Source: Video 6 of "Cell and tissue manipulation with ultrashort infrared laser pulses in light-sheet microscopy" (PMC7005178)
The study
The authors couple a femtosecond infrared laser to a multiview light-sheet microscope (MuVi-SPIM), so that they can cut, cauterize or optogenetically activate chosen regions of living Drosophila and zebrafish embryos while imaging them.

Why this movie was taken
It is part of the optogenetics demonstration. The Drosophila embryo expresses mCherry-CRY2-dOCRL (light-sensitive CRY2 fused to the catalytic domain of a PI(4,5)P2 phosphatase) and CIBN-pmGFP, CRY2's membrane-anchored binding partner. A rectangle in the mid-ventral region (not outlined in the frames) was scanned with a 780 nm pulsed laser in repeated cycles, beginning before gastrulation. Single-plane time-lapse, one greyscale panel, ventral surface facing the viewer; the grey signal is most likely mCherry (CRY2-dOCRL), though the channel is not stated. The related figure has anterior left; the movie's orientation is not confirmed. Printed clock in minutes:seconds, 00:00 to 22:20, 17 frames (about 1.4 min apart on average). Scale bar 50 µm.

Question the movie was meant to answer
How is the CRY2-dOCRL signal distributed within cells over time around local photo-activation, and how do the cells and tissue inside and outside the activated region behave?

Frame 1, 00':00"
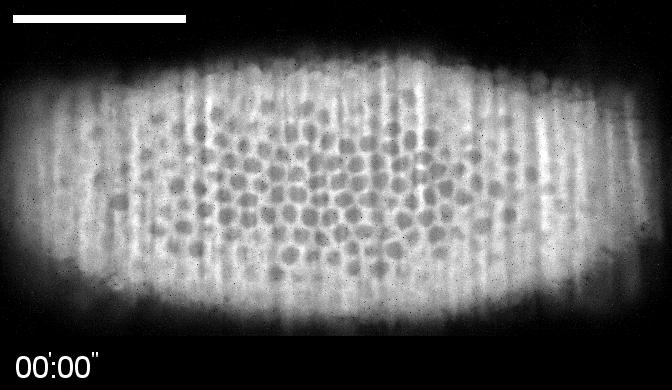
The system is the ventral blastoderm of a *Drosophila* embryo before gastrulation, a single sheet of cells destined in part to become mesoderm. Normally, the ventral cells assemble actomyosin beneath their apical membranes, constrict their apices and fold inward as the ventral furrow. This depends on plasma-membrane PI(4,5)P2, which helps anchor and organise cortical actin. The experiment targets that lipid. In the dark, CRY2-dOCRL is cytosolic and far from its substrate; two-photon excitation should make CRY2 bind CIBN at the membrane, bringing the phosphatase to PI(4,5)P2. In other work such recruitment takes seconds and blocks apical constriction. Restricting it to a mid-ventral rectangle tests whether neighbouring cells can still fold alone.

For now the enzyme looks unrecruited. The signal, probably mCherry, fills the cytoplasm and is largely excluded from the nuclei, which appear as dark discs about 5 µm across, and no sharp membrane outlines stand out. The closely packed, roughly round nuclei and absence of any furrow fit cellularization or its end, though this plane cannot show how far the membranes have grown in. Nuclei appear mainly mid-ventrally probably because the flat optical section cuts the curved embryo at nuclear depth there, and through more apical cytoplasm around it; the parallel stripes are light-sheet shadowing.

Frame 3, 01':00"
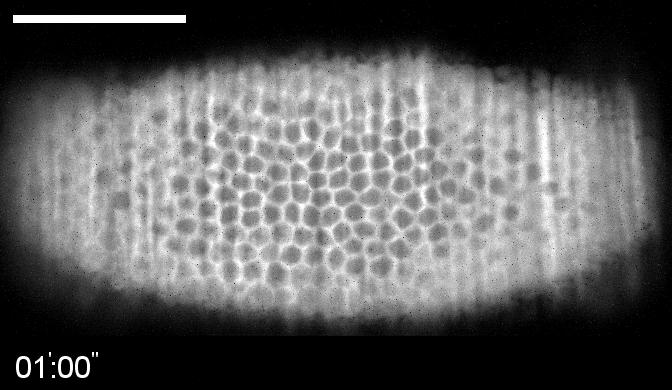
The mid-ventral cells are moving CRY2-dOCRL from cytoplasm to plasma membrane, the expected result of two-photon activation making CRY2 bind CIBN. Here the presumed mCherry signal has drawn into thin, bright outlines that join into a polygonal mesh. The cell interiors have dimmed, so the dark areas now fill most of each cell rather than just its nucleus. The outlines are faint at 30 s and clear by 1 min. This gradual build-up probably reflects repeated laser scans recruiting more enzyme each cycle.

Cells toward both ends of the embryo still show dark nuclei in diffuse cytoplasm, so recruitment seems confined to the illuminated block. A few more nuclei have come into view there, suggesting slight drift in depth, but that alone would not produce a mesh limited to this patch.

PI(4,5)P2 is probably now being depleted at these membranes, though the lipid itself is not imaged. Neither apical constriction nor a furrow is visible yet, so the effect on folding cannot be judged.

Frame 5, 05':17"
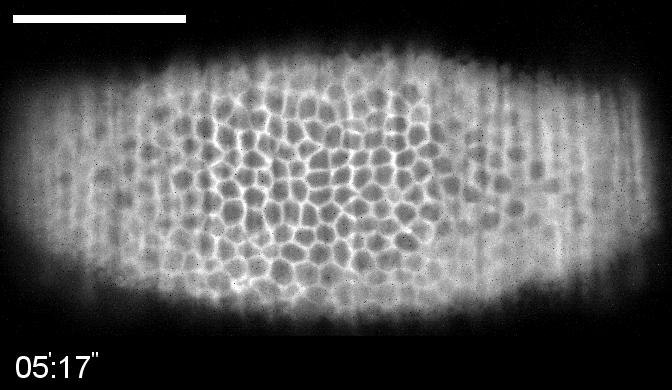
The mid-ventral cells keep recruiting CRY2-dOCRL to their plasma membranes and holding it there. The outlines have sharpened into an almost continuous polygonal network, clearer at 3:57 and clearest now, while the interiors stay dim. CRY2-CIBN pairs come apart within minutes in the dark, so the repeated scans are probably replacing complexes that are lost. More cells on both flanks now show outlines, either from continued recruitment or because the optical plane now cuts them at a different depth.

The two ends of the patch differ. At the posterior edge recruitment falls away within a cell or two, and the cells beyond still have dark nuclei in diffuse cytoplasm, so activated protein seems to stay within the cells where it was made active. At the anterior edge the outlines fade more gradually, over roughly four cells, which could mean weak activation there or a different height of section.

The activated cells have become less uniform, some angular or elongated and others small. This could reflect altered cortical tension, early pulling by neighbours or a shifted plane. No coordinated narrowing or furrow is visible inside or outside the patch, so blocked folding cannot yet be distinguished from folding that is not yet due.

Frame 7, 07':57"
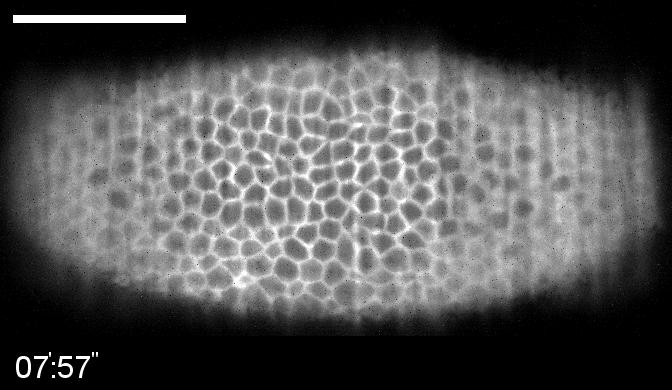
The mid-ventral cells are still concentrating CRY2-dOCRL at their plasma membranes, though more slowly. Membranes are now about 1.55 times as bright as cell interiors, against 1.48 at 5:17; absolute brightness falls slightly across the whole embryo, probably by bleaching, so the thinner mesh is not a sign of enzyme leaving. Binding and dark release may be approaching balance.

The posterior end of the patch stays sharp: cells just beyond it still have dark nuclei in diffuse cytoplasm. At the anterior end and along the flanks, more cells now show faint outlines, perhaps from low-level activation or a changed optical section.

Cells near the posterior edge, inside and outside it, have moved together about 2 µm toward the posterior pole. Those at the anterior edge barely moved, and the unactivated cells in front of them have gone about 1 µm the other way. This could be slight tissue stretching, but is too small to call morphogenesis. Activated cells remain varied in shape and mostly wide. No furrow appears in either region, so blocked folding still cannot be inferred.

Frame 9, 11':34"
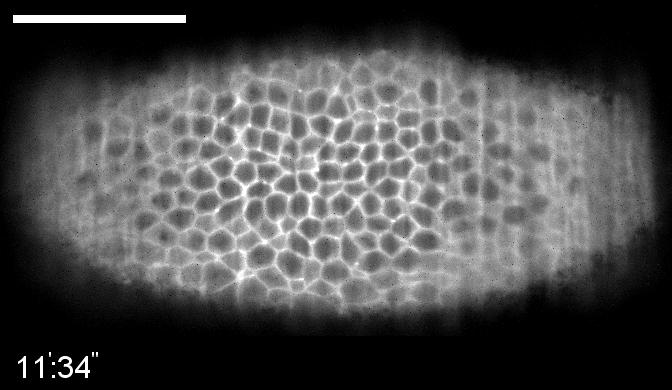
The embryo is starting to move as a tissue while its mid-ventral cells hold CRY2-dOCRL at their membranes, now at the strongest membrane-to-interior contrast so far. Cells at the posterior edge and their unactivated neighbours have shifted together about 3-4 µm toward the posterior pole, in step across the boundary. Cells at and just in front of the anterior edge have moved up to 2-3 µm the other way, so the edges separate and the patch lengthens along the body axis. This strengthens the stretching I was cautious about at 7:57.

The unactivated tissue in front of the patch is also starting to narrow: its two flanks come about 3 µm closer across the midline, whereas the patch's own flanks do not. Contractile cells beyond the patch are probably pulling on a patch that cannot pull back, though embryo-wide movement or a shifted section could contribute. On one flank beside the posterior edge, outlines have become faint streaks along the body axis, perhaps stretched cells.

Activated cells stay mostly wide, in a thinner, crisper mesh with some bright spots at junctions. Coordinated apical constriction is not visible there. No furrow has appeared outside, so this convergence is only a first hint of a folding comparison.

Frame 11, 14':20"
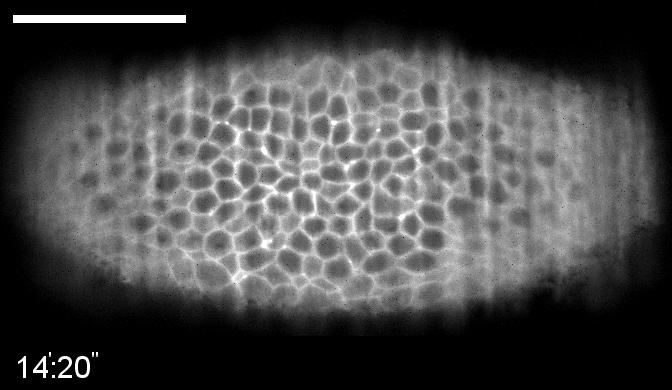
The activated ventral cells still hold CRY2-dOCRL at their membranes, but its distribution is becoming uneven. Bright clumps now mark several meeting points between cells. At least two can be followed as small spots that grow, so they are not just flicker. They could be folded or crowded membrane, or membrane retained because PI(4,5)P2 loss impairs endocytosis; one marker cannot separate these.

The patch is still lengthening, but only slightly: posterior-edge cells move another 2 µm or so toward the posterior pole and anterior-edge cells about half a micron or more the other way. Diffuse cytoplasm and dark nuclei persist beyond the posterior edge, so the signal boundary is holding.

Those unactivated posterior neighbours now behave differently from the patch. Their two flanks come about 2 µm closer across the midline, and cells farther back move less than cells beside the patch, so the tissue shortens slightly along the body axis as well. This could be early contraction.

Activated cells increasingly differ in width, shape and interior brightness, probably partly because the plane cuts them at different heights. Small cells remain scattered among wide ones, rather than forming a narrowing midline band. This is consistent with impaired apical constriction, but no furrow is visible outside either, so the comparison remains tentative.

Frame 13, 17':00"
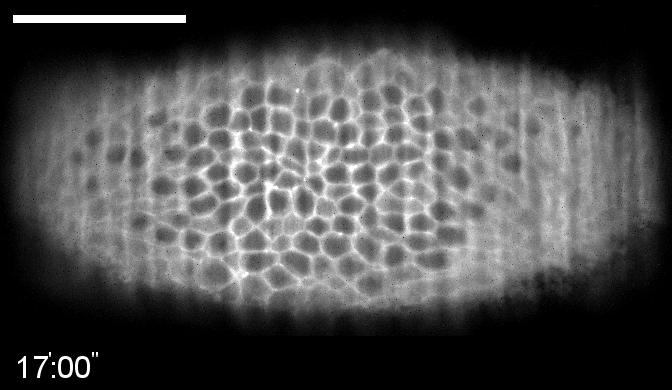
The unactivated ventral cells behind the patch now show signs of contraction. Their two flanks come about 4 µm closer across the midline, against 1 µm or less inside the patch, and the tissue shortens about as much along the body axis. Nuclei there fade along the ventral midline but remain visible on one flank. A simple focus change would hardly pick out the midline; nuclei probably move basally, as they do when mesoderm cells constrict their apices (PMC6276876). The groove itself is not visible in this plane.

The activated cells respond by stretching along the body axis. Cells at the posterior edge have moved another 3-4 µm toward the posterior pole while those at the anterior edge have hardly moved, and several cells near the posterior edge have elongated that way. In earlier work, CRY2-OCRL cells likewise failed to constrict and were drawn out by contracting neighbours (PMC4683098). Whole-embryo movement could still contribute.

CRY2-dOCRL remains on the membranes, but the outlines are broader and hazier; a changed section can explain the blur without enzyme release. One bright clump stretched into a streak, then vanished, while another persisted, so not all clumps are stable accumulations.

A few small cells near the patch's centre look squeezed and slanted, but wide cells surround them and the patch has not folded.

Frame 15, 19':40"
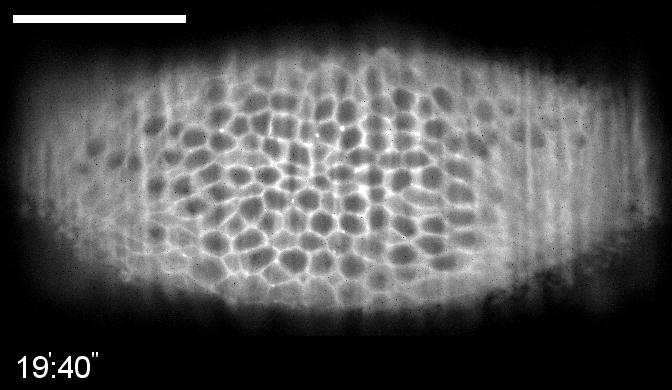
Contraction of the unactivated posterior tissue continues, and the activated sheet is still lengthening and may now be narrowing slightly. Behind the patch few nuclei remain at this depth along the midline, although those on one flank persist, and its flanks close by another 3-4 µm. This looks like the onset of furrowing, seen through lost nuclei and convergence rather than as an open groove.

Cells at the patch's posterior edge travel another 3 µm or so toward their pole, and many are drawn out along the body axis. Cells at the anterior edge move about 2-3 µm the other way. Several cells on both flanks of the patch edge about 1 µm toward the midline, and more flank cells show outlines. Neighbours are probably pulling the patch lengthwise and drawing it inward, but a slight embryo roll or depth change could add to this.

CRY2-dOCRL outlines persist with slowly declining contrast; haze from a changed section, bleaching or some enzyme loss could each contribute. The flank clump has largely faded while an irregular one appears near the midline, so clumps turn over; uneven illumination may exaggerate some.

Wide activated cells still surround scattered small ones and form no furrow. Beside contracting neighbours, blocked constriction in the patch is now better supported.

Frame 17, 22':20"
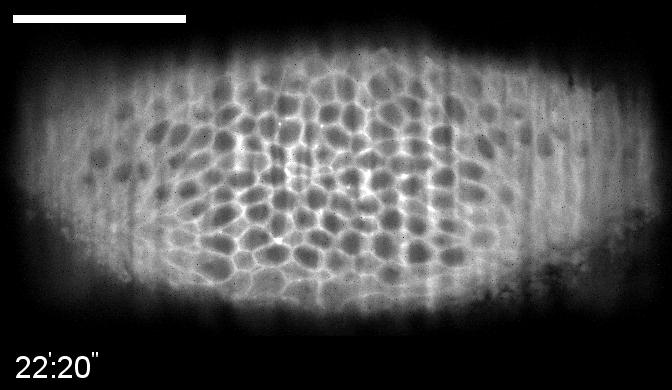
The activated sheet is still converging as well as lengthening. Its two flanks move toward the midline from opposite sides, each by about 1 µm. This weakens the embryo roll I suggested at 19:40, which should carry both flanks the same way, though a depth change could still contribute.

Cells at the posterior edge travel another 3 µm or so toward the posterior pole. Cells at the anterior edge now move about 1-2 µm in that same direction, so part of this motion is shared drift, perhaps as the posterior end of the embryo begins its own movements. The activated cells are now clearly elongated along the body axis and larger in section, about 40 µm² against 31 µm² at 5:17, and fan out toward each end of the patch.

Near the midline, a few small cells look squeezed among crowded, bright outlines, probably from passive compression or weak residual contraction. CRY2-dOCRL remains membrane-bound; the midline clump persists in altered shape and another appears on a flank.

Behind the patch, flanks have closed further and midline nuclei remain out of the plane. A sagittal recording of this same embryo agrees: the ventral layer is about 34 µm tall in front of the patch and 38 µm behind it, but 26 µm within it. Unactivated cells have therefore lengthened and begun to fold, while activated cells have stretched instead. A deep groove is not visible on either side.

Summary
In this ventral blastoderm, light controls where a PI(4,5)P2 phosphatase acts. Activated CRY2-dOCRL binds membrane-anchored CIBN; in other work, the resulting lipid loss blocks apical constriction (PMC4683098). At 00:00 the presumed mCherry signal fills the cytoplasm around dark nuclei. Mid-ventral cells gain faint membrane outlines by about 30 s and a clear mesh by 01:00, while their interiors dim. Membrane-to-interior contrast rises to about 11:34, then declines slowly, but the mesh persists to 22:20, so repeated scans probably replace complexes lost by dark release. Cells beyond the posterior edge keep diffuse cytoplasm.

From about 08:00 the sheet starts to move. By 11:34 the patch is lengthening along the body axis, and by 22:20 it is roughly 30% longer, with cells about 30% larger in section and elongated. Unactivated tissue does the opposite: from 11:34 its flanks converge on the midline, and from about 15:40 midline nuclei behind the patch leave the plane while those on one flank stay. These are signs of apical constriction and early furrowing. The patch itself narrows only slightly and does not fold. Depth changes and drift limit exact measurement.

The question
The movie answers the localisation question clearly: 00:00, 01:00 and 05:17 show CRY2-dOCRL moving from cytoplasm to membrane in the mid-ventral cells, and 11:34 to 22:20 show it staying there. Confinement is convincing at the posterior edge, but less so at the anterior end and flanks, where outlines fade gradually.

It also answers the behaviour question, less directly. Activated cells stay wide and stretch (11:34 to 22:20), while unactivated cells behind them converge, shorten along the body axis and lose midline nuclei from this plane (14:20 to 22:20). The authors' legend reports furrows on two sides of the patch but not within it. This plane does not show the groove, but a sagittal view of the same embryo shows the ventral layer growing taller on both sides and thinner in the patch. The movie shows neither PI(4,5)P2 nor an unilluminated control embryo.

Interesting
Axial stretching: contracting neighbours probably pull on a patch that cannot pull back. Earlier CRY2-OCRL work saw the same elongation, with hyper-constricted cells outside the patch (PMC4683098). I am fairly sure of the stretch and its link to neighbours, though posterior drift contributes. Image myosin, cut at the boundary and measure recoil, and compare catalytically dead OCRL.

How far the neighbours can fold: in that earlier work, blocking about 75 cells in the middle of the furrow arrested the whole furrow. Here the neighbours have begun to contract, but no deep groove is seen by 22:20, so delay and arrest cannot be separated. Follow the embryo longer, and vary patch length.

Membrane clumps: a bright junction on one flank is present by about 05:17 and fades after 18:20; smaller clumps at cell meeting points grow around 13:00 to 14:20 and turn over. They could be stalled endocytosis or folded membrane. I am confident that they exist, but their nature is a guess. Test with dextran uptake, clathrin and membrane markers in z-stacks, alongside dead OCRL.

Uneven boundary: the posterior edge stays sharp while the anterior end and flanks gain outlines. This could reflect scattered activating light, diffusion of activated CRY2, or a changed section. I am sure of the asymmetry but not its cause. Shift or rotate the rectangle, and image in 3D with CIBN-pmGFP as the membrane reference, using GFP excitation only at the end because it activates CRY2.

